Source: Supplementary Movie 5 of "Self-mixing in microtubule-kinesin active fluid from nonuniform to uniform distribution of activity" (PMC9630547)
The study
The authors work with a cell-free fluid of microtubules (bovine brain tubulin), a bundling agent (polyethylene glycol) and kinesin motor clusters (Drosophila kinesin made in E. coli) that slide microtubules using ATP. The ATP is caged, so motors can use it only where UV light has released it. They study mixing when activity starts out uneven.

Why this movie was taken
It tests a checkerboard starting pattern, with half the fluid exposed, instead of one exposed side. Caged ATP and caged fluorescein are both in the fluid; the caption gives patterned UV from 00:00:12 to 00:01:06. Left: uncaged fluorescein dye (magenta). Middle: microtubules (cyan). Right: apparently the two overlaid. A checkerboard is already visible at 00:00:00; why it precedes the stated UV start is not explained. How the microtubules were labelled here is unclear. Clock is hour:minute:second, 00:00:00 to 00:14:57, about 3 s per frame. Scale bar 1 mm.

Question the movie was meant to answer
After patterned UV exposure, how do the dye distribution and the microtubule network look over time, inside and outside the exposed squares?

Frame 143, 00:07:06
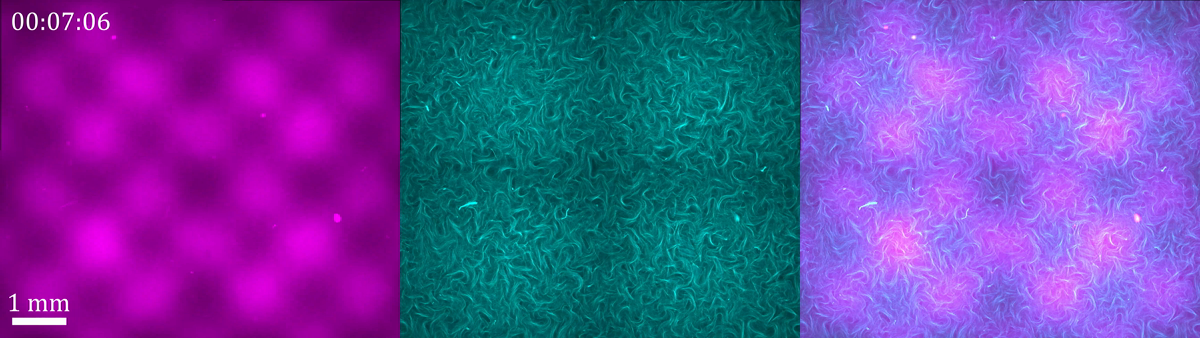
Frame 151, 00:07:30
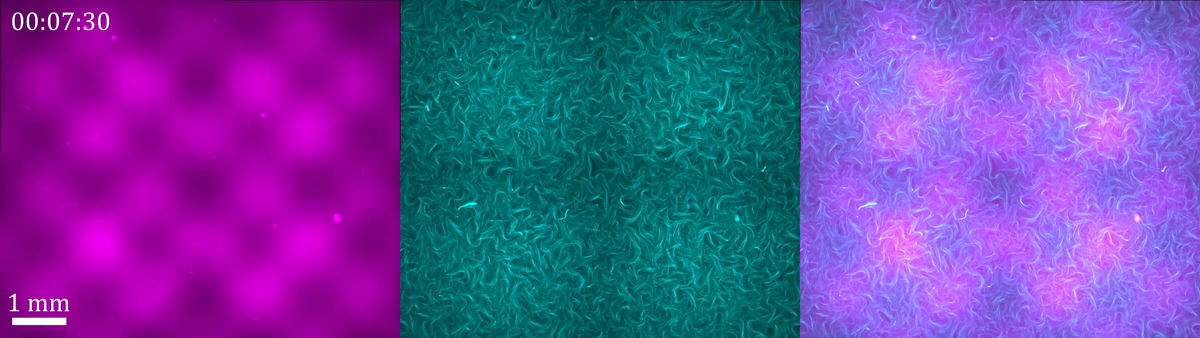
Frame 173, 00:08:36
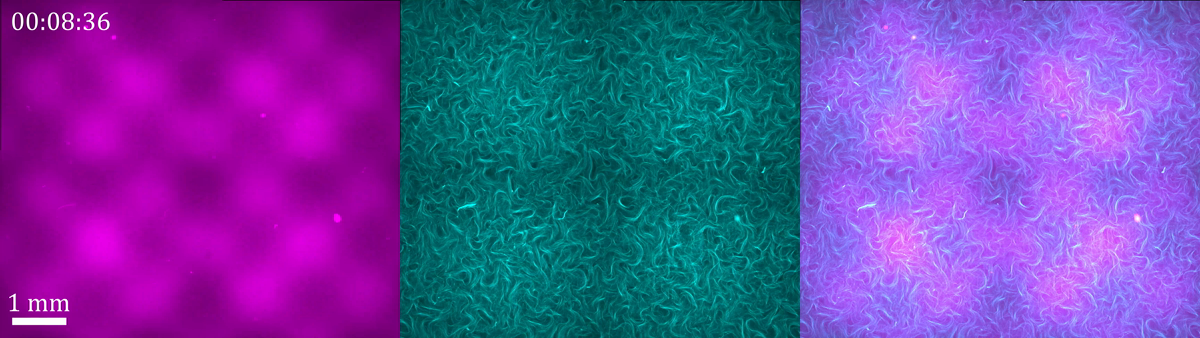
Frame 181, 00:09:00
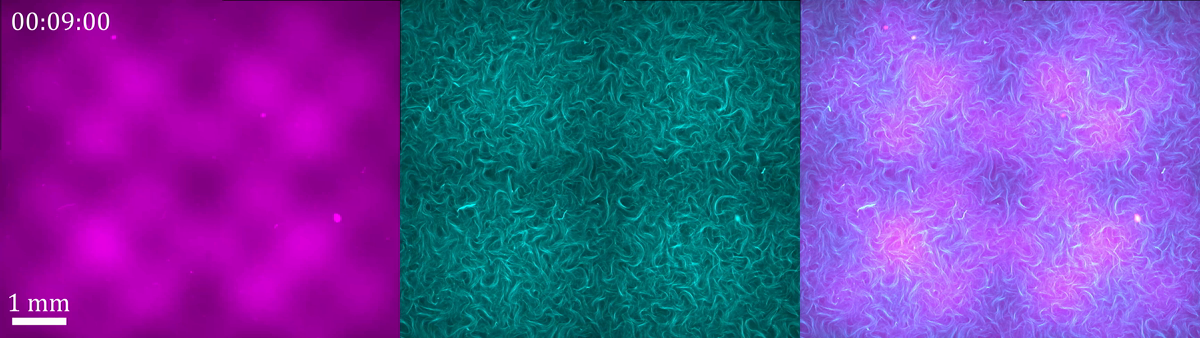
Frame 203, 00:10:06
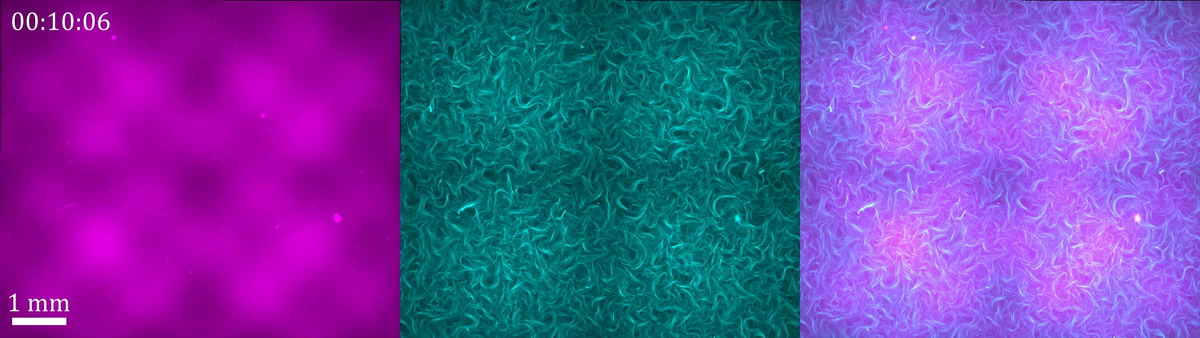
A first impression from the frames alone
Bundle motion remembers the UV pattern after texture and dye have levelled. Seen: by about 00:07 both kinds of square carry similar bundles. To the end, exposed squares replace their pattern in about 45 s, while arches and hooks in unexposed squares stay recognisable for minutes. Meanwhile the dye checkerboard falls to about 6% of its 00:01:39 contrast. Established: ATP is a small molecule and kinesin steps well at tens of micromolar ATP, so a diffusively levelled fuel supply should give similar speeds. Inference: the network may store its activation history, for example as tighter cross-linking or thicker bundles formed under scarce fuel, or as UV softening of the exposed gel. Otherwise motion depends very sharply on a small remaining ATP difference. The background does not explain this.

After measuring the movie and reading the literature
Active gel remembers where light switched it on
In one sample of a motor-driven microtubule gel, all 21 unlit squares of a light checkerboard still rearranged far more slowly than the lit squares minutes after a dye released with the fuel had largely evened out, and they never caught up within 15 minutes.

Three things stand against a broad claim. There is one sample. The only other movie that can be tested does not repeat it. And the tests that would name the cause (an ATP sensor, the same UV on ordinary ATP, a late uniform UV dose) cannot be made from film.

The fluid is a gel of microtubule bundles held and driven by kinesin clusters. Half of it, in 1 mm squares, was given fuel by UV. The observation is that the pattern of motion outlives the pattern of dye, and it holds. Texture halves in about 45-54 s in exposed squares; in unexposed squares it takes 138 s at frame 114, 192 s at frame 174, and from frame 234 it never halves in 13 of 21. From frame 114 on, all 21 unexposed squares are slower than every exposed one by this measure. Direct displacement agrees: 21 of 21 lie below the exposed median at every time, and with whole-square drift and strain removed 21 of 21 lie below the slowest exposed square from frame 114. Texture matching does not remove it; shifting the grid half a square does.

Dye meanwhile falls to 8% of its contrast, with a corrected ratio of 0.87-0.89 at the end, at a rate close to plain diffusion. If ATP follows, the speed law in the paper predicts nearly equal speeds.

Unexposed squares also slow as dye arrives: 20 of 21 between frames 84 and 204, by about half, and 21 of 21 after strain removal. This needs care. They first sped up, and after frame 174 they are flat. Exposed squares slow as well, 17 of 21 over the same frames, though less. Part may be general ageing. What remains firm is that there is no catch-up.

I favour a mechanical memory: sudden fuelling fluidised the exposed gel, slow fuelling left the rest coarse and stiff. The store is inferred. UV softening would draw the same map. In Movie 1, unexposed gel near the line reaches exposed-like mobility within ten minutes and no step remains at 12 h; this argues against lasting UV damage, and equally against a general memory. The memory may need the slow regime of Movie 5. Movie 3 shows dye only.

The paper plots only dye for the checkerboard. Its Supplementary Fig. 7e shows speed lagging dye at a moving one-sided front, a related but catching-up effect. PMC10165807 reports fivefold speed hysteresis blamed on network structure. What is left as new is its spatial form between neighbours sharing a levelling fuel.

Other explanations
1. UV or photoproduct softening of exposed squares. Draws the same map; not excluded. Against: Movie 1, also UV-activated, has no step at the UV line at 12 h and near-line catch-up; Fig. 1d-e shows full normalised speed beyond the original edge. But that fluid had hours to mix and no fluorescein. About 0.25.
2. ATP not levelled, or a very steep dependence on it. With K = 270 uM the paper's speed law gives a ratio of at least 0.80-0.89; about a fifth power or more would be needed (inference). A fixed rule also predicts speed-up, not seen after frame 84, unless a general decline hides it. About 0.15.
3. Network-melting delay (the authors' account). Predicts eventual catch-up: seen in Movie 1, absent here for over 10 min. It may be a very slow version in this low-speed fluid. About 0.13.
4. Rigor-bound kinesin clusters enriched in unfuelled squares: a molecular form of the leading account, untestable here.
5. Codec, jumps, shading, texture contrast: rejected. About 0.02.

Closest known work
Nearest: PMC10165807 (opened), Lemma et al. 2023. In a light-activated kinesin-microtubule fluid, speed at the same low light was five times higher after saturating light than before; gel structure had changed, and network properties were held responsible. Same: speed depends on history at equal drive. New here: the difference is spatial, between neighbouring squares sharing a levelling fuel, with ATP-driven conventional motors, and shows no catch-up over the film.
PMC9617906 (opened), Najma et al. 2022: motors fluidise or stiffen a gel depending on ATP. Same: basis for two mechanical states. Differs: no history test in the passages read.
PMC9630547 (source, opened): activity lags ATP while the gel melts.
Gagnon et al. 2020, self-yielding networks: seen as a citation only.

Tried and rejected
Half-pixel jumps: removed, result holds. Texture strength: matched, difference stays. Mask chance effect: shifted grids null or inverted. Drag at square scale: drift and linear strain removed, difference and slowing stay. Continued slowing to the end of the film: rejected, flat after frame 174. Slowing unique to unexposed squares: rejected, exposed squares slow too. Grey-level matching late (0.40-0.43 vs 0.86-0.91) is weak because of mosaic shading. Dye carried mainly by flow: decay 0.0032-0.0038 per s equals diffusion at 162-192 um2/s for 1 mm squares, somewhat above what the paper gives for inactive gel, so a small flow share is possible. Long-lag tests in Movie 1 uninformative; replaced by 6-24 s lags.

